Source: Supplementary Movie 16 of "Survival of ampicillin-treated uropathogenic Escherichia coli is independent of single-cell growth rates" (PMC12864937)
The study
The authors grow E. coli in microfluidic devices under constant medium flow, add ampicillin and later wash it out, and follow single cells by time-lapse microscopy to compare their growth before the drug with their fate. Most experiments use a uropathogenic strain, CFT073.

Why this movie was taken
To make the same kind of observation in a second pathogen, enterohaemorrhagic E. coli (EHEC) strain CIP 105917. The file order and text point to this movie; its full caption was not available. Cells carry a plasmid expressing YFP (green; abrupt loss of fluorescence is used as the sign of lysis); phase contrast appears to be the magenta channel. The large circular outline is a microchamber patterned on the coverslip; the small central circle is a pillar supporting the overlying membrane. The medium is probably LB and the ampicillin 50 µg/ml; the times of drug addition and removal are not known here. Printed clock 0 to 1137 min, about 3 min per frame. Scale bar 10 µm.

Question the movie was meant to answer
How do individual EHEC cells behave before, during and after ampicillin exposure, and how does growth before the drug relate to each cell's fate?

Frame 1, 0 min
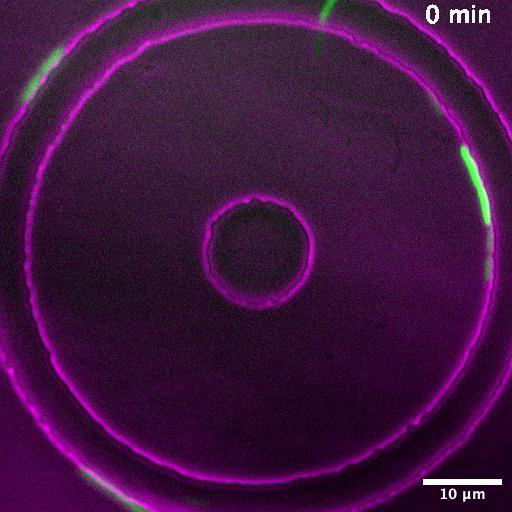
These EHEC cells are rods that grow by inserting new peptidoglycan along their side walls and then divide by building a septum at mid-cell. The wall holds back turgor pressure. Ampicillin acylates the penicillin-binding proteins that crosslink new wall, while wall hydrolases keep cutting, so in E. coli generally a growing cell weakens its own envelope and bursts, and faster growth usually means faster lysis. Cells that grow slowly or not at all often survive longer, although survivors can also come from growing cells; following each cell before, during and after the drug can separate these routes. Cytoplasmic YFP reports envelope integrity, since a lysed cell spills it abruptly.

At the start the population is sparse, and the chamber interior is almost empty. One strongly YFP-positive rod, about 10 µm long, lies against the chamber wall with a much dimmer cell at its end; other cells sit along the outer rim and across the top wall. The bright rod is long for a single E. coli, so it is probably close to division, an unresolved pair, or mildly filamentous. Its YFP shows an intact cell, but one frame cannot show growth. The dimmer cells may carry less YFP or lie out of focus, so dimness alone does not mean death.

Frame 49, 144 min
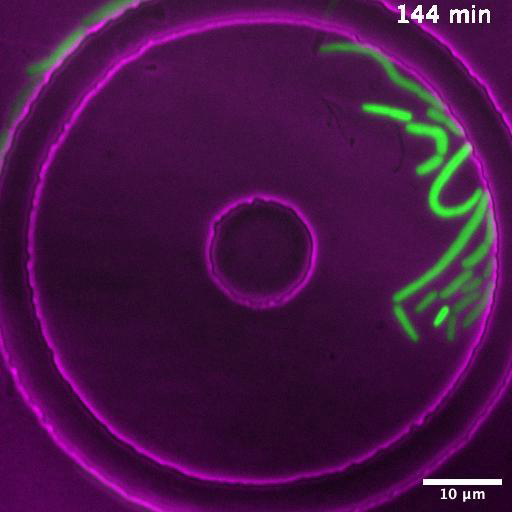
These EHEC cells are in active growth: they build wall and biomass, and none visibly lyses. The long YFP-positive rod was indeed close to division, since it had split into two by 24 min. Its descendants now total about 55 µm of cell length, up from about 10 µm, a doubling time near one hour. The dim neighbours were alive too: they have multiplied into a fan of mostly short rods along the chamber wall, so their low YFP probably reflects inherited plasmid or expression differences. An arrow that appears every 15 min from 12 min marks one rod of this fan, which elongates and has divided by 144 min; the authors are evidently following its lineage.

Division is uneven in the bright lineage. Two relatives elongate to 15 µm or more, and one of these bows into a U, probably buckling as it grows between contacts. The other sheds short cells from its far end, one near 108 min and another near 135 min. Septation therefore lags growth in some cells, perhaps through stress. Ampicillin blocking septation could also do this, but continued division nearby and intact YFP favour drug-free growth.

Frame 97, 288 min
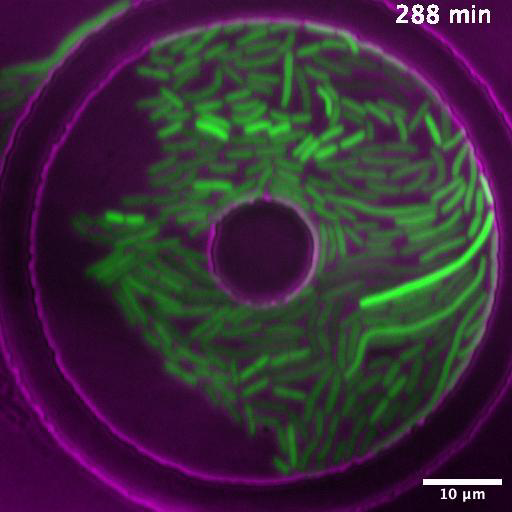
The EHEC population is still in rapid, apparently drug-free growth. Cell mass has risen roughly tenfold, a doubling time near 40 to 45 min. Growing, dividing rods push one another outward, so the colony spreads from the chamber wall around both sides of the pillar. No lysis is evident, and continued septation argues against effective ampicillin for most of the interval.

The arrowed lineage shows that its cells are ordinary fast growers. It divides near 186, 225 and 262 min, about every 37 min, and the daughter born near 186 min lengthens from 4.4 to 7.5 µm in 30 min, so it grows at least as fast as the population.

Other cells depart from this. The U-shaped filament had only delayed division: it shed an end cell by 168 min and broke into several segments by 216 min. A strongly YFP-positive cell at the wall has elongated past 20 µm without visibly dividing, so division delay is cell-specific. The stubby cell shed near 108 min does not grow at all, holding about 2.8 µm from 135 to 276 min, so a non-growing minority exists before the drug.

Most cells have dimmed gradually, which suggests YFP dilution or falling expression rather than lysis.

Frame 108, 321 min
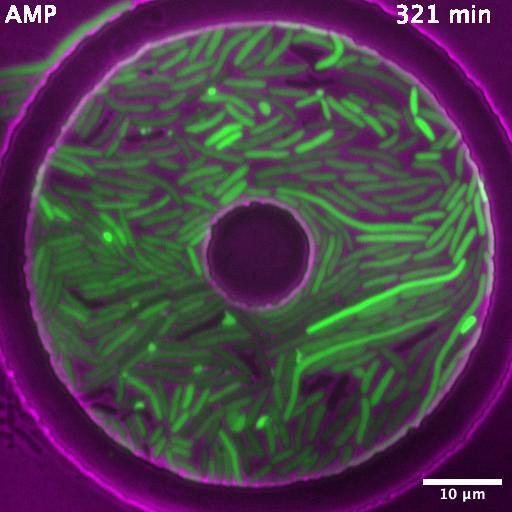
Ampicillin is now present, and these EHEC cells keep growing until individual walls begin to fail. The AMP label appears between 288 and 294 min, which supports the earlier drug-free reading. The rods still fill the empty side of the chamber by about 315 min, so the drug does not stop biomass growth at once. The arrowed lineage divides once more near 294 to 297 min, and its marked daughter lengthens from about 3.0 µm at 303 min to 3.7 µm at 318 min, still intact.

The first compact, strongly YFP-positive body appears by 306 min, and dark, YFP-negative rods follow within minutes. Left of the pillar's upper side, a dark rod has a bright sphere at its tip at 315 min, and by 321 min only faint specks remain. Probably the wall tears locally, cytoplasm herniates as a membrane-bound bulge, and the bulge then bursts.

Lysis is scattered: ghosts lie beside intact neighbours, so cells differ in when they fail. Both long filaments remain YFP-positive, though one has a small protrusion at its bend, perhaps an early bulge. It is too early to link growth to fate.

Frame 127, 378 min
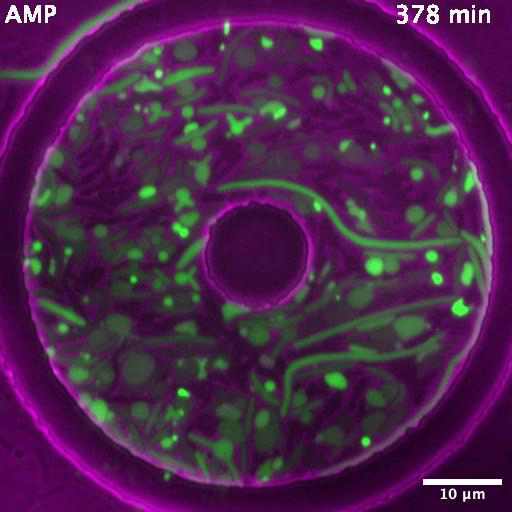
Ampicillin now drives mass envelope failure: most of the EHEC rods that filled the chamber have emptied into dark ghosts, largely between 330 and 360 min. This is roughly 40 to 70 min after the drug label appeared, or about one pre-drug doubling. That fits growth-coupled killing, in which hydrolases keep cutting wall that can no longer be properly crosslinked.

The arrowed rod, a fast grower until now, does not burst. It stops lengthening near 3 to 4 µm by about 340 min and its signal falls by about half between 333 and 369 min, yet it keeps a rod outline. It may have leaked some YFP, although lost glow from lysing neighbours adds to the fall.

Other bodies persist as YFP-retaining spheres, some compact and bright, others dim and up to about 4 µm wide. These are probably wall-damaged, spheroplast-like cells or released cytoplasm; retained YFP does not prove viability.

The filaments fare differently. The S-shaped cell above the pillar lengthens from about 21 to 33 µm without visible division, consistent with blocked septation. The two lower filaments barely elongate and dim but remain intact-looking, including the one with the protrusion.

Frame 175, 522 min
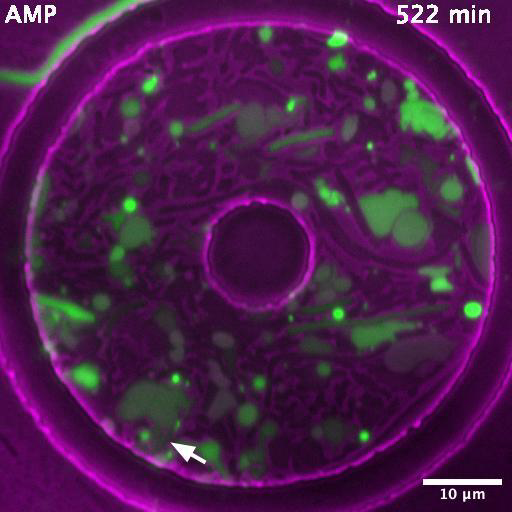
Under continued ampicillin, late-dying filaments and wall-damaged bodies have followed different courses. The bent filament with the protrusion empties by about 402 min, so its intact look did not last. The S-shaped cell keeps elongating without visible division, from about 33 to 50 µm by 498 min, then loses its YFP between 504 and 510 min and leaves a dark ghost. Its growth had slowed to a doubling time near 200 min, so inhibited wall synthesis can support slow elongation for hours without ensuring survival.

The arrowed cell behaves in the opposite way: a dim rod of about 3 to 4 µm stays beside the arrow from 408 to about 504 min with no clear elongation, then fades into the haze of neighbouring bodies. It therefore looks growth-arrested after fast pre-drug growth.

Some rounded bodies disappear, but others enlarge. Right of the pillar, one spreads from about 2 µm to a lobed body about 7 µm wide without dimming, and a lobed mass at the chamber wall expands and brightens. Passive swelling should dilute YFP, so continued synthesis in wall-deficient, L-form-like cells is likely, though flattening or fusion may contribute. My "released cytoplasm" reading does not fit these bodies.

A few other rods and the dim straight filament retain YFP.

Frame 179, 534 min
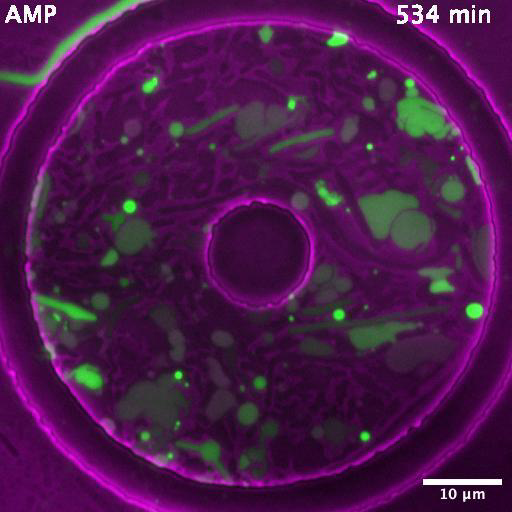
Under continued ampicillin, the wall-damaged EHEC bodies are still being lost one at a time, and by two routes. Several YFP-positive rounded bodies vanish within single 3-min steps: one next to the pillar's left side between 525 and 528 min, leaving a small remnant, and others near the top of the chamber and below the pillar by about 531 min. Such abrupt loss fits membrane rupture.

The broad, lobed body near the chamber wall behaves differently. It loses about a third of its YFP between 522 and 525 min but keeps its outline, then holds steady. That pattern suggests a leak that let some protein out, perhaps through a small or resealed membrane tear, rather than bursting. A retained outline therefore does not prove an intact cell. The arrow does not mark this leak: it has pointed beside this body for over two hours, at the place of the dim arrested rod, which is now too faint to separate from the surrounding haze.

The two short rods above the pillar, the bright rod at the wall and the dim straight filament keep their YFP without visible growth or division. They are candidates for slow-growing survivors, but viability can be judged only from regrowth after washout.

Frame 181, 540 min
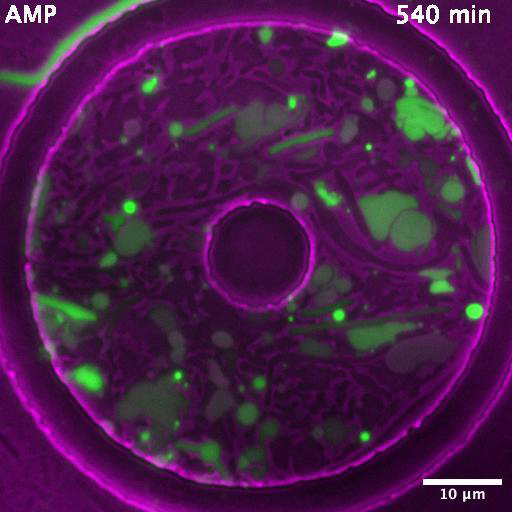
The EHEC survivors and wall-damaged bodies hold steady under continued ampicillin: none clearly bursts, grows or divides over these 6 min. The slight softening of small bodies at 540 min is a focus shift, not YFP loss.

The leaky, lobed body keeps its outline and its remaining YFP. A small protein should drain quickly through an open tear, so this plateau favours a membrane that has resealed, although trapped or slowly escaping protein could look similar. Resealing would not show that the cell is viable.

The intact rods, including the bright one at the wall, keep their length. Six minutes cannot separate dormancy from slow growth, because even the filament's earlier doubling time of about 200 min would add only about 2%.

The arrow returns at 537 min to the lower edge of the lobed body, where the arrested rod of the followed lineage was last resolved. Only faint, mottled signal remains there, so whether that rod is still whole cannot be judged from these frames.

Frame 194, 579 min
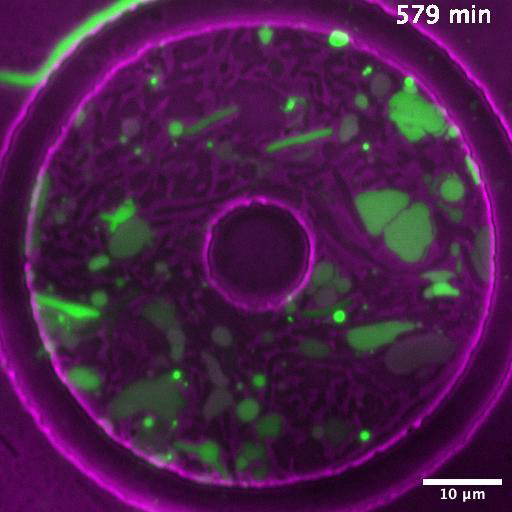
Ampicillin is now withdrawn, with the AMP label ending between 552 and 558 min after about 4.4 h, but washout has not yet brought visible regrowth. Envelope failure outlasts the drug. A bright sphere at the wall and a large dim body above the pillar vanish between 546 and 552 min, and other bodies collapse or vanish up to about 573 min. Such bodies already lack adequate wall, and acylated penicillin-binding proteins probably need replacement, so removing drug cannot restore them at once.

A bright lobed body at the wall dims between 546 and 552 min, then keeps its outline, a second example of a leak followed by a plateau. Right of the pillar, a paired wall-damaged body still expands: its dimmer half widens, matches its partner's YFP and flattens against it, consistent with biosynthesis, though flattening or a cytoplasmic connection could contribute.

The dim straight filament has lost its YFP, so it was not a survivor. The intact rods barely change length. The arrow keeps returning to the place of the arrested rod of the followed lineage, where only faint signal and no growth can be made out.

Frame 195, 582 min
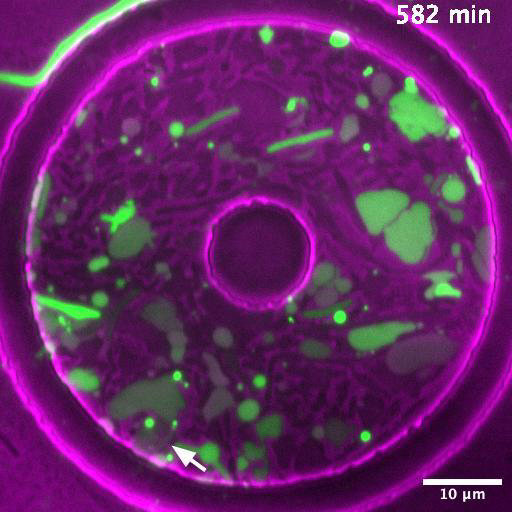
The EHEC cells and wall-damaged bodies are still in a post-drug lag about half an hour after the AMP label ended: none clearly bursts, grows or divides in these 3 min. The whole field is brighter and crisper in this one frame, so small spheres are not brightening biologically. The brighter rod above the pillar stays near 8 µm; at the pre-drug rate it should gain roughly 0.4 µm per frame, so it has not resumed fast growth, though slow growth would be missed. Its retained YFP shows only that protein is still held inside.

The arrow's tip touches the end of a YFP-positive cell with narrow arms and a bulge about 2.5 µm wide, but this contact is misleading. The arrow has marked the same place since before that bulge formed, and its target is the faint, arrested rod just beyond the tip. The bulged cell is a separate neighbour: its shape fits a rod whose wall failed locally while its membrane held. Recovery there would require rebuilding the wall around the bulge or growing from the rod-shaped arms, and neither is visible yet.

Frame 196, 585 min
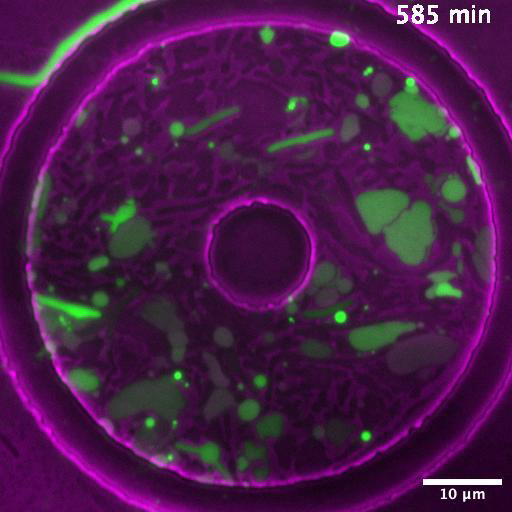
The EHEC survivors remain in the post-drug lag: over these 3 min no cell clearly bursts, divides or grows, and the small differences in outline and brightness are within focus flicker. The uniform rod above the pillar keeps its length and YFP, which still cannot separate dormancy from slow growth.

With the arrow gone, the bulged cell near the wall is fully exposed. Both narrow arms join its swelling, which sits roughly mid-way along a cell about 10 µm long. This supports a rod whose wall failed locally while its membrane held. A mid-cell position suggests failure at a prospective division site, where septal wall synthesis and hydrolase activity are concentrated; in other E. coli work, β-lactam bulges often form there. This is a guess, since its formation was not followed.

The bright rod at the wall is wider near its free end, so my "intact rod" label was too confident: it may also carry local wall damage.

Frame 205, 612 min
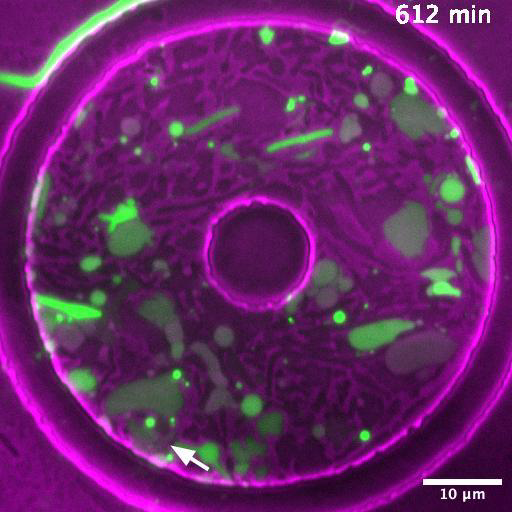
Nearly an hour after the AMP label ended, large wall-damaged EHEC bodies are still failing, and no cell visibly regrows. In the expanding pair right of the pillar, one partner first dims by about a fifth between 588 and 591 min; its neighbour then empties completely between 591 and 594 min, while the first keeps most of its YFP and fades slowly, shrinking and rounding up. A shared cytoplasm would have drained both at once, so the two were probably separate compartments, and the burst or loss of contact may have injured the survivor of the pair. Their earlier expansion, even if biosynthetic, was not recovery; without adequate wall, enlargement probably made their membranes more fragile.

The bright lobed body near the wall loses YFP more gradually, mostly between 594 and 606 min, and keeps much of its outline, as expected for a slow leak. A dim rod just below the pillar also disappears by 594 min.

The brighter rod above the pillar remains near 8.5 µm. Even a 200-min doubling time would add about 10% over this interval, so it is nearly growth-arrested, though dormancy and death remain indistinguishable. The arrow still marks the faint rod's place near the wall, where no growth is visible.

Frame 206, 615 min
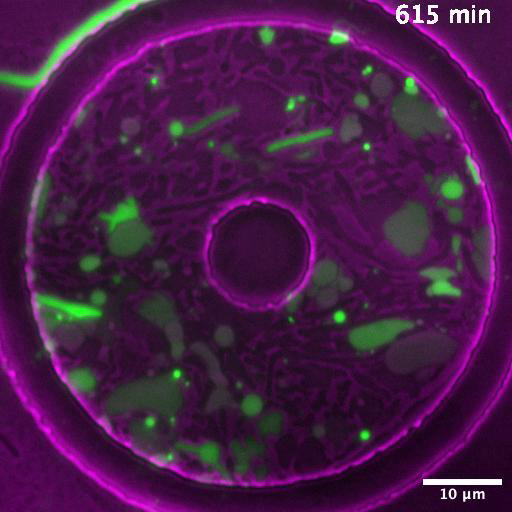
The EHEC survivors remain in the post-drug lag, about an hour after the AMP label ended: over these 3 min no cell visibly regrows or divides, and the large leaky bodies keep their outlines and dim YFP. One small sphere near the chamber wall, beside a large dim body, almost disappears. It may have ruptured, but other small spheres soften with a focus shift, so one frame cannot settle this.

The bulged cell, again free of the arrow, still has its narrow arms and a swelling about 2.5 µm wide, as at 585 min. Its membrane has therefore held YFP for half an hour without obvious expansion or a return to rod shape, so the wall defect is probably stable but not yet repaired. The bright rod at the wall shows its thickening toward the free end more clearly, which supports local wall damage there too.

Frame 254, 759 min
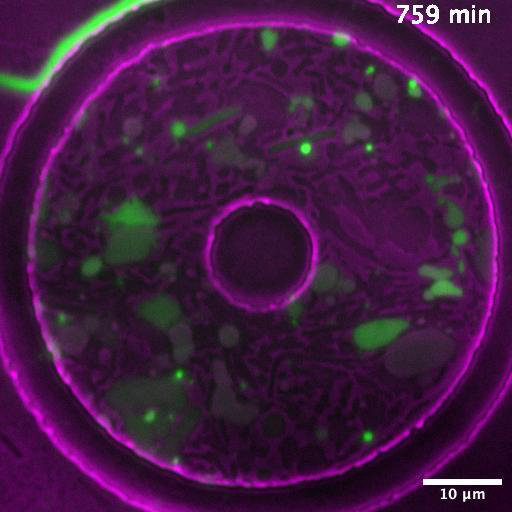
The first EHEC recovery begins while other bodies keep failing. About 2.5 h after the AMP label ended, a faint rod of about 3.7 µm is resolved again at the arrow by 711 min, and it lengthens to 5.3 µm by 738 min and about 6.9 µm by 756 min, a doubling time near 50 min. The arrow has marked this place since ampicillin, when a dim arrested rod lay there, so this is probably the same cell, although haze hid it for about three hours. Elongation as a rod implies that crosslinked wall is being made again.

The other rod-shaped candidates are lost. The brighter rod above the pillar holds its length and YFP to 687 min. By 711 min it has dimmed, with a small bright bud near mid-cell, and by 735 min the bud is a sphere over 1 µm wide beside a faint rod. Cytoplasm has probably herniated through a mid-cell wall defect, which supports septal weakness. The bulged cell vanishes between 714 and 717 min, so its defect was not stable as I proposed; the bright rod at the wall goes between 750 and 759 min.

A few wall-damaged bodies still enlarge, such as the lobed one left of the pillar, but none has returned to rod shape.

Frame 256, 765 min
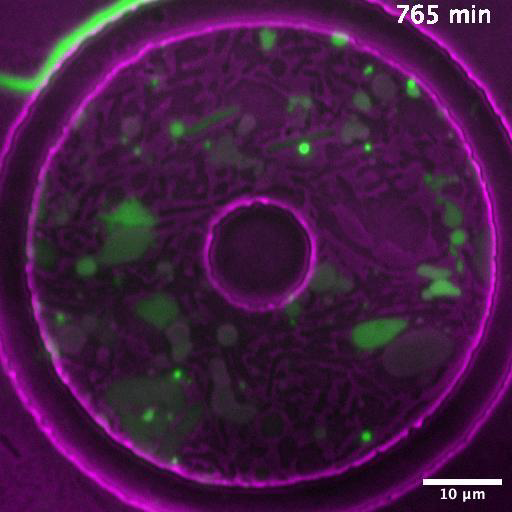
The recovering EHEC rod at the arrow continues to elongate. It now spans about 7.5 µm from the chamber wall along the faint, leaky mass, with its outer half of 4 to 5 µm better resolved than the inner half; its leading end moves outward between 756 and 765 min, so it is a growing cell rather than an extension of the mass.

Wall-damaged bodies nearby are changing shape as soft, membrane-bound compartments. Between 762 and 765 min, the dimmer body left of the pillar abruptly stretches toward a small oval neighbour, which rounds up and shifts slightly toward the chamber wall. Right of the pillar, two faint rounded bodies merge into one lobed outline. Both changes fit membranes poorly constrained by peptidoglycan, able to deform, touch and perhaps fuse. A sudden shape change within 3 min is too fast for growth. Local pressure or flow could also cause it, and contact alone would look like fusion at this resolution.

The rod with the bright bud holds steady, so its herniation has paused.

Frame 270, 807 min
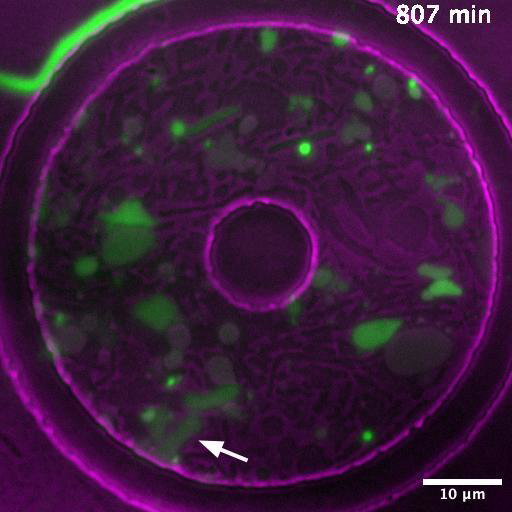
The EHEC survivor now grows and divides as a rod, confirming its recovery. The arrowed cell lengthens from about 7.5 µm at 765 min to 10 µm by 780 min, narrows mid-way by 786 min, and by 795 min appears as two angled rods totalling about 12 µm, reaching about 13 µm by 807 min. This continues the doubling time near 50 min, close to the pre-drug rate, though the dim lower end makes lengths uncertain. Elongation with septation implies that penicillin-binding proteins work again, probably through new synthesis. The upper daughter brightens, consistent with renewed YFP production; the lower stays dimmer.

The large leaky mass beside it vanishes between 777 and 780 min while the rod persists, so the two were separate. The arrowed place held a short rod during ampicillin and a rod again at regrowth, which favours a persistent rod over a wall-deficient body as the source. In other E. coli, growing cells can likewise survive ampicillin by arresting growth after exposure and resuming after a long lag [PMC12074638].

Elsewhere damaged bodies still fail: a sphere and small beads at the opposite wall disappear by 771 min.

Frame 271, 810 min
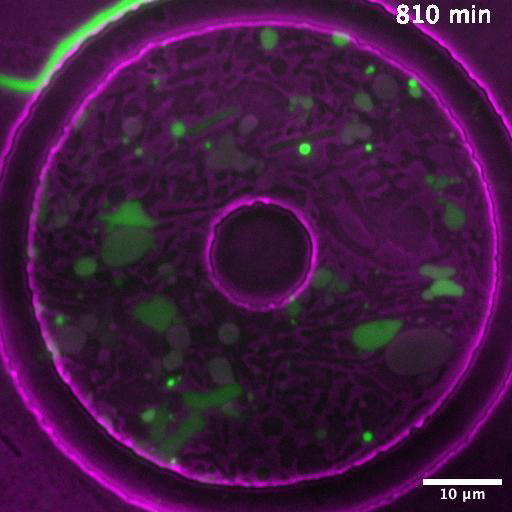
The recovering EHEC cells keep their rod form, though 3 min is too short to measure growth: at the earlier one-hour doubling they would add only about 3-4%. A sharper focus resolves them better. The two rods are each about 7 µm long, and the lower one's end meets the side of the upper rod, slightly in from its tip. Two cells sliding past each other after division would look like this more than one bent cell would, which supports completed septation. Both look nearly 2 µm wide, so width control may not yet be normal, although blur adds to this.

A dimmer elongated body, about 4 µm long, converges with the lower rod near the chamber wall. It may be a third descendant, making my earlier count of two too low, or an unrelated damaged cell.

No other body clearly bursts or resumes rod growth; crisper small spheres reflect focus.

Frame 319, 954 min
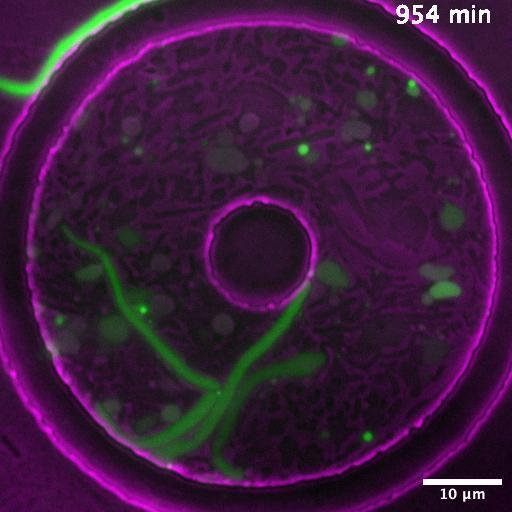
The recovered EHEC lineage now grows robustly as filaments: it rebuilds side wall well but septates rarely. Its combined length rises from about 18 to 95 µm, again a doubling time near one hour, and three filaments of about 24 to 42 µm push toward the pillar and along the chamber wall. The dim third body grows into the longest, so it was alive and probably a descendant. A break in the lower rod at 858 min and a sharp kink in the longest filament at 954 min may be divisions.

Recovery is not secure in every relative. The upper rod keeps its place but loses its YFP between 858 and 864 min, the sign of lysis, about 5 h after the drug. One filament keeps a swollen end while much of its length is narrower, suggesting that new wall restores rod width and old, deformed wall persists at the pole; this filament is visibly dimmer at 954 min than one frame earlier.

Filamentation could reflect residual inhibition of septal PBP3 or an SOS block.

No wall-damaged body visibly regains rod form; several vanish, including the bright teardrop right of the pillar and both lobed partners to its left.

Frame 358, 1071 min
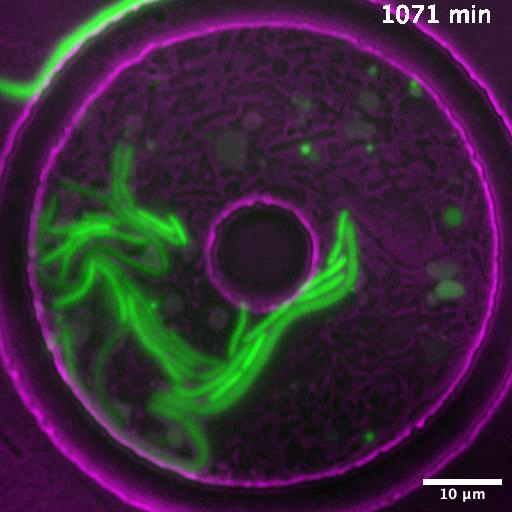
The recovered EHEC lineage has regained division: septation now catches up with elongation, so filaments break into chains of rods while biomass keeps rising. It first loses a member. The filament with the swollen end, dimming at 954 min, empties almost completely by 963 min, leaving only a short piece at the chamber wall that fades later. Damaged old wall or incomplete repair probably caused this late lysis, nearly 7 h after the drug. Even so, total cell length increases roughly fivefold, a doubling time near 50 min, though overlap and blur make this approximate.

The kink noted at 954 min was a division, since by 972 min the cut-off end cell lies beside the longest filament, which pushes past it. Further breaks appear near its tip and mid-length by 993 min, then divisions multiply from 1014 min. Cutting at several sites suggests the filaments held segregated chromosomes awaiting septa, probably until PBP3 activity returned or an SOS block lifted. The new rods are narrower, near 1 µm, and brighter, consistent with restored width control and YFP synthesis; wider, dimmer filaments still bend along the chamber wall.

Regrowth spreads only from this lineage; the remaining rounded bodies show no return to rod form, so recovery is rare here.

